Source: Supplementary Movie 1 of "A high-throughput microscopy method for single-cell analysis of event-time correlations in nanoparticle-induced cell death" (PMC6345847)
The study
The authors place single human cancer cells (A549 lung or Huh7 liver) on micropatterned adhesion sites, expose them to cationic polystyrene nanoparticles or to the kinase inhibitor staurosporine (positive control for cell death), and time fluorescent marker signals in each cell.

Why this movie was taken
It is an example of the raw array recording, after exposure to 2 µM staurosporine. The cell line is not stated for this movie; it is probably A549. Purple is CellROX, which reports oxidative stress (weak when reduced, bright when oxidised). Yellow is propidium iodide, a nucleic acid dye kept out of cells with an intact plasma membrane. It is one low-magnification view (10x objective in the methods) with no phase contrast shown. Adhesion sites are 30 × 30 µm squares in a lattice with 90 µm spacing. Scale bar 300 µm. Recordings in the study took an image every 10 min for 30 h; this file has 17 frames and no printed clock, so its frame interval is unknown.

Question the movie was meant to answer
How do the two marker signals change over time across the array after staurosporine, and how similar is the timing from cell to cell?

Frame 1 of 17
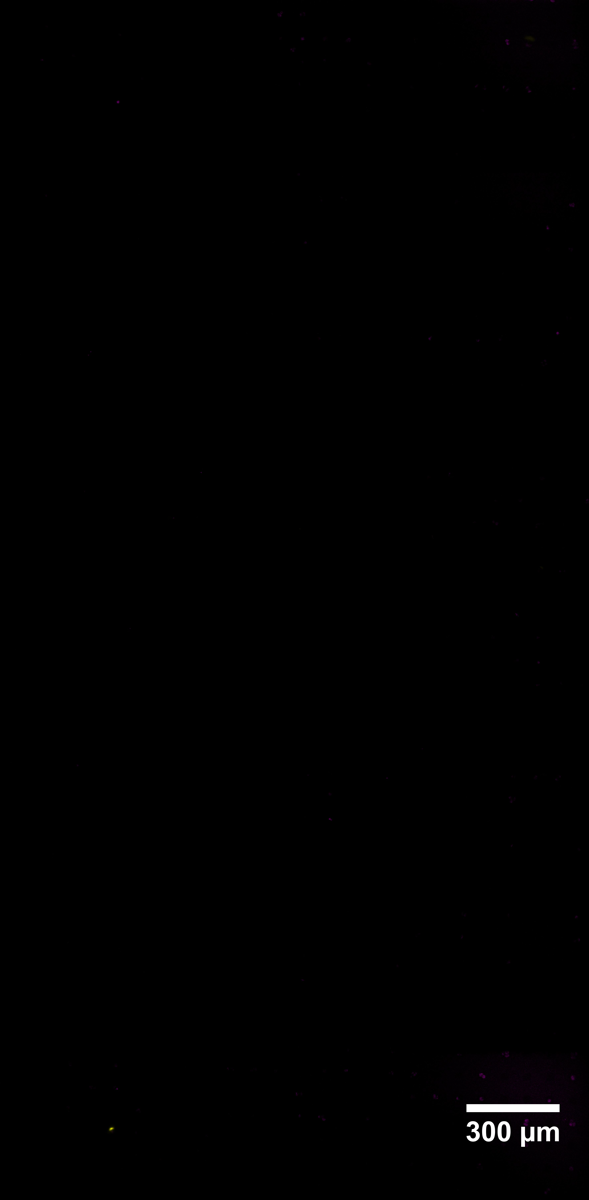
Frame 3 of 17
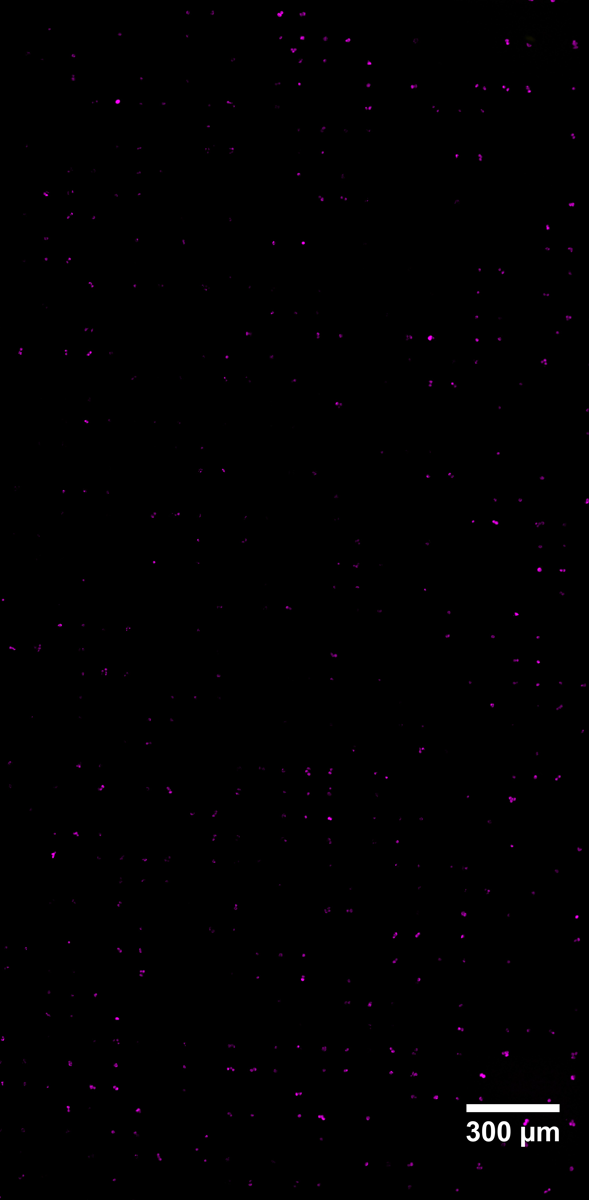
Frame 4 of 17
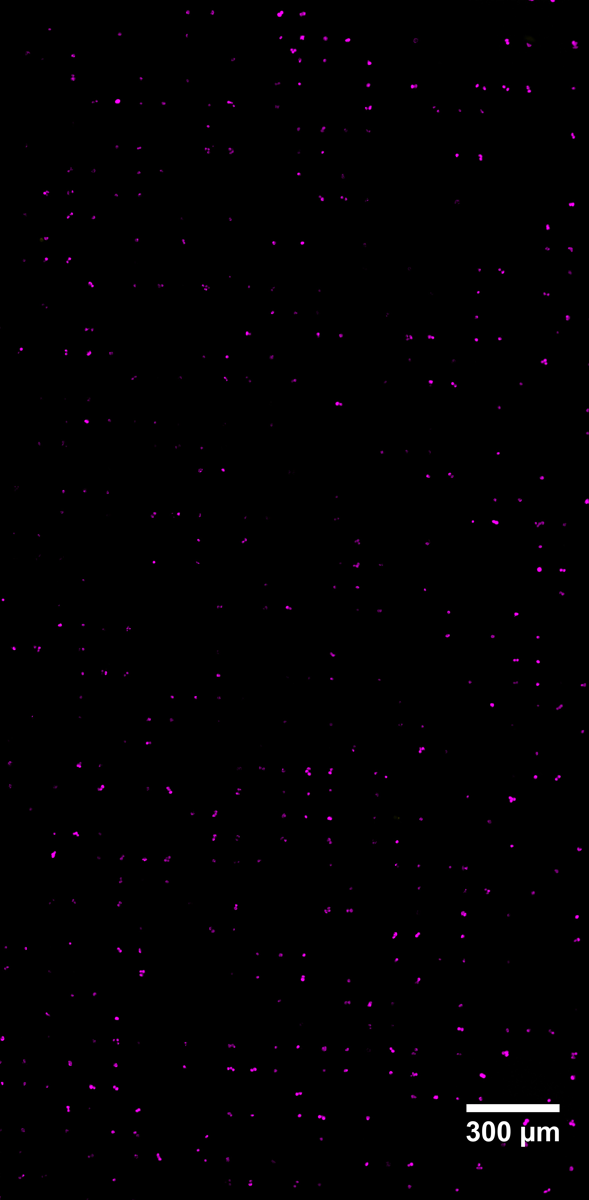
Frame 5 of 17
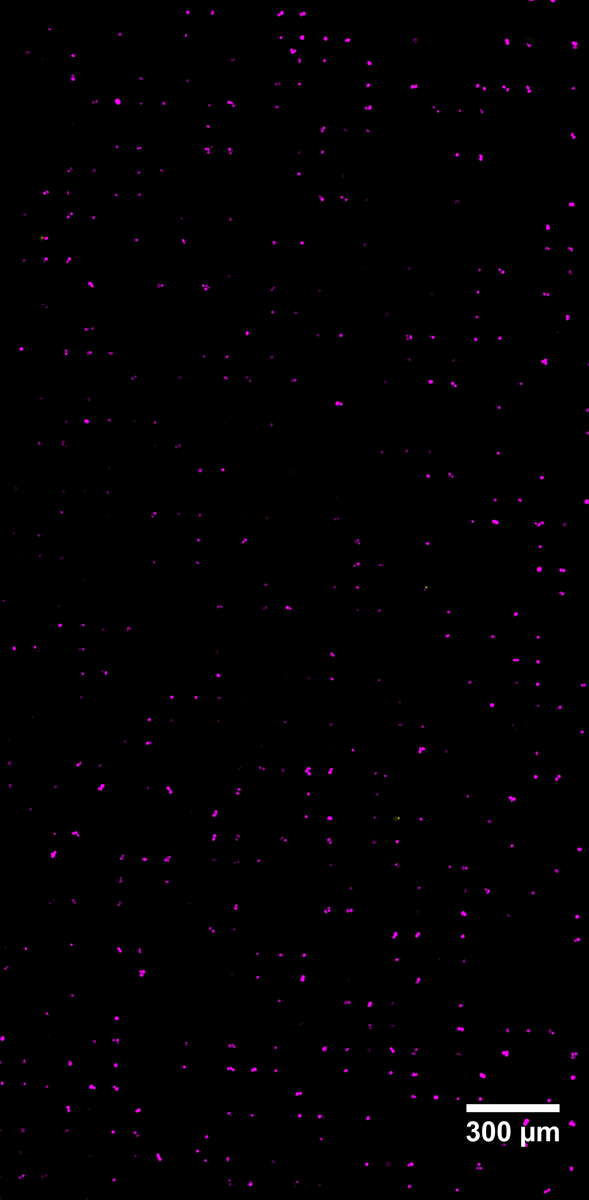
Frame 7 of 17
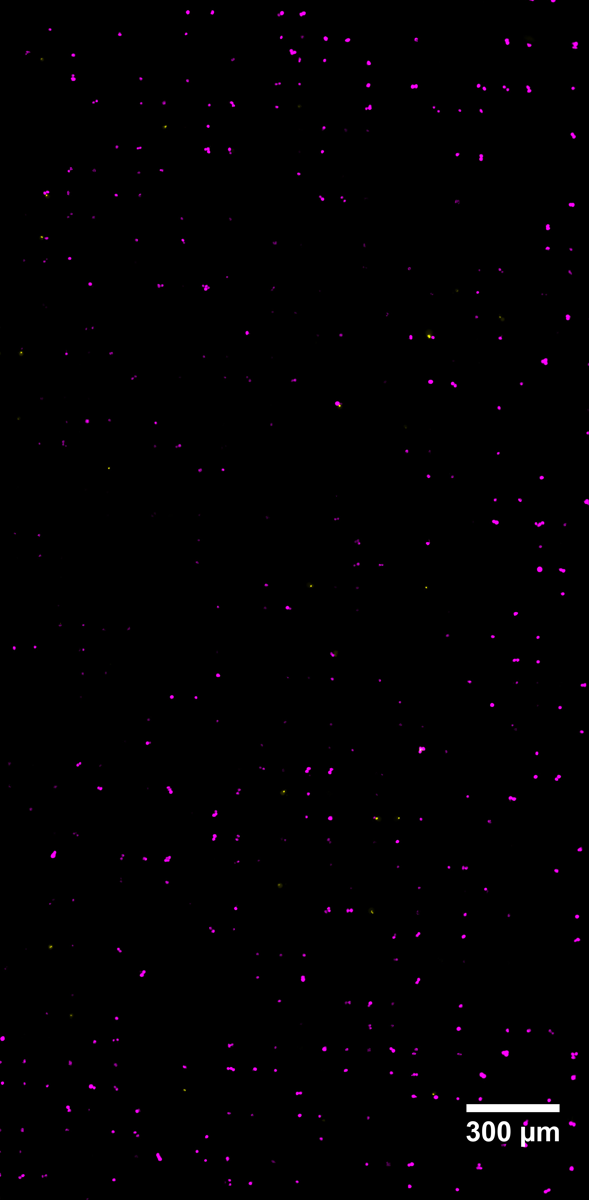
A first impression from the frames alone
The first cells visible in CellROX are also the last to keep it, and they show no clear propidium iodide. Seen: three sites in the lower right are the clearest CellROX signals at frame 1, inside a patch of raised background. The same three sites are still lit at frame 17, two of them reduced to small spots. None shows clear propidium iodide of its own, although a propidium iodide spot appears close by at the right margin. A weaker raised patch at the upper right of frame 1 overlaps the other late-holding, late-leaking region. Inference: something present at the start, such as extra dye, less drug, medium composition, several cells per site or a different light dose, may set both the early signal and the late fate. Strong early oxidation going with long survival would be the reverse of a simple toxic-oxidant picture. The patch has a straight edge, so stitching or illumination is a serious alternative.

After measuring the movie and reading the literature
Uneven tile lighting helps decide which cells glow first
In this stitched movie, cells near the top of every camera tile light up earlier, an imaging effect that does not change how long they last, and the remaining link between early glow and long survival disappears once region and brightness are allowed for, although why cells at the right-hand corners last longest is untested.

The decisive tests, raw tiles with a flat field and a dye-only well, cannot be run here, so causes remain inferred. 

The first reader saw a patch at lower right that glows in CellROX at frame 1, and cells there that keep their signal without taking up propidium iodide (PI). The patch is real: a raised background with a straight upper edge, gone by frame 5. Several sites in or beside it hold CellROX to frame 17 with no PI. But "the first are the last" fails a count. Only 4 of the 10 brightest early sites by peak are lit at the end and 4 have taken up PI. The brightest of all, inside the patch, does so at frame 10. Of 30 lasting sites, 13 had no measurable early signal.

Across 483 sites, early signal falls from top to bottom of the camera tile in 24 of 24 tiles. Lifetime does not (13 down, 11 up), nor does PI timing (12 and 12). Shading therefore helps decide which cells appear first without deciding how long they last. Movie 2 shows that a CellROX background fading while cells brighten is ordinary in this assay. That the patch is where starting background, shading and the black display floor meet is inferred.

Shading is not everything. Region explains more of the early signal (0.36 of rank variance) than tile position does (0.14), and it also explains lifetime (0.37). Inside tiles, raw early signal still goes weakly with longer lifetime (19 of 23 tiles, r 0.14), and this is lost when peak brightness is included. Larger, brighter or multi-cell sites staying above a threshold would give this.

The regional lag itself may be real. Of 15 sites on raised background 1 is PI positive, against about 60% of matched sites elsewhere. Against other sites in the same tile the difference is not significant, two clusters are too few, and lifetime does step at the lower-right seam. Two upper-right tiles also show timing that follows tile position.

Early oxidation as a mark of survivors is unlikely. Relative early signal goes with earlier PI in 19 of 24 tiles. This agrees in direction with Fig. 5c, where faster CellROX rise accompanies earlier mitochondrial permeabilization.

The paper does not map timing by position in any main figure, and uses background-corrected single-cell sites. Mosaic shading and bleaching medium are well known. I give 0.7 to shading, region and brightness together explaining the link, and 0.15 to one local condition causing both the glow and the delay.

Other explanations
A. Brightness, size and display threshold. For: peak vs lifetime rho 0.61 overall, 0.53 within tiles; median area 67-71 px in right corners vs 38 px at centre left; 243 of 483 sites saturate; within-tile link lost when peak is added. Against: patch excess survives peak-and-area matching across the array. 0.7 that it is a substantial part.
B. Real regional difference (drug or dye dose, medium, temperature, well border). For: CellROX and PI both late in right-hand corner tiles (lifetime 14.3 frames, 27% PI positive) vs central left (5.6-7.5 frames, 61-86%); PI-positive spots not dimmer there, though few. Against: no control well; left border not protected. 0.5 for the regional lag; 0.15 that the same condition also raised the initial background.
C. Lower light dose at mosaic borders. For: top, bottom and right hold longest. Against: left border among the shortest-lived; no effect of tile position on timing overall. 0.1.
D. Strong early oxidation protects cells. Against: within tiles higher frame-2/peak goes with earlier PI in 19 of 24 tiles and earlier half-decay in 16 of 24 (controlled r -0.28 and -0.20). Saturated peaks make the ratio approximate. Below 0.05.

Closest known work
Nearest: PMC5472168 (BaSiC, opened by passages): uneven illumination causes discontinuities in mosaics, background medium bleaches in time-lapse, and both distort single-cell signals. Same class of artefact; not CellROX or death timing. Left as new: only that this particular movie shows it, which is not a biological finding.
PMC6345847 (source, opened): same assay, rate-timing relation in the opposite direction, no spatial analysis.
PMC5003484 (same group, opened by passages): pSIVA peak correlates with onset time (about -0.6), with cell size or bleaching suggested; multiply occupied sites excluded. Different marker and agent; no positional map in the passages read.
PMC11990085 (title and abstract only): vignetting grids in stitched images.
The regional lag: one search for positional effects on death timing gave no match; that is weak evidence of novelty.

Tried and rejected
Raw correlation (rho 0.42) as proof: falls to 0.17 with peak, 0.10 with peak and x, -0.01 with |y-600| as well. Lower PI sensitivity at right: spots equally bright. Shading as cause of lifetime: no dependence on tile position overall, with exceptions in two upper-right tiles. My first claim that early visibility is mostly shading: withdrawn, region explains more. One script stopped part-way; its remaining tests were rerun in checks. Limits: half the sites saturate; lattice pitch 22.95 px is 90 um only at 3.9 um/px while the scale bar gives about 3.2, so micron sizes are not used; frame interval unknown.

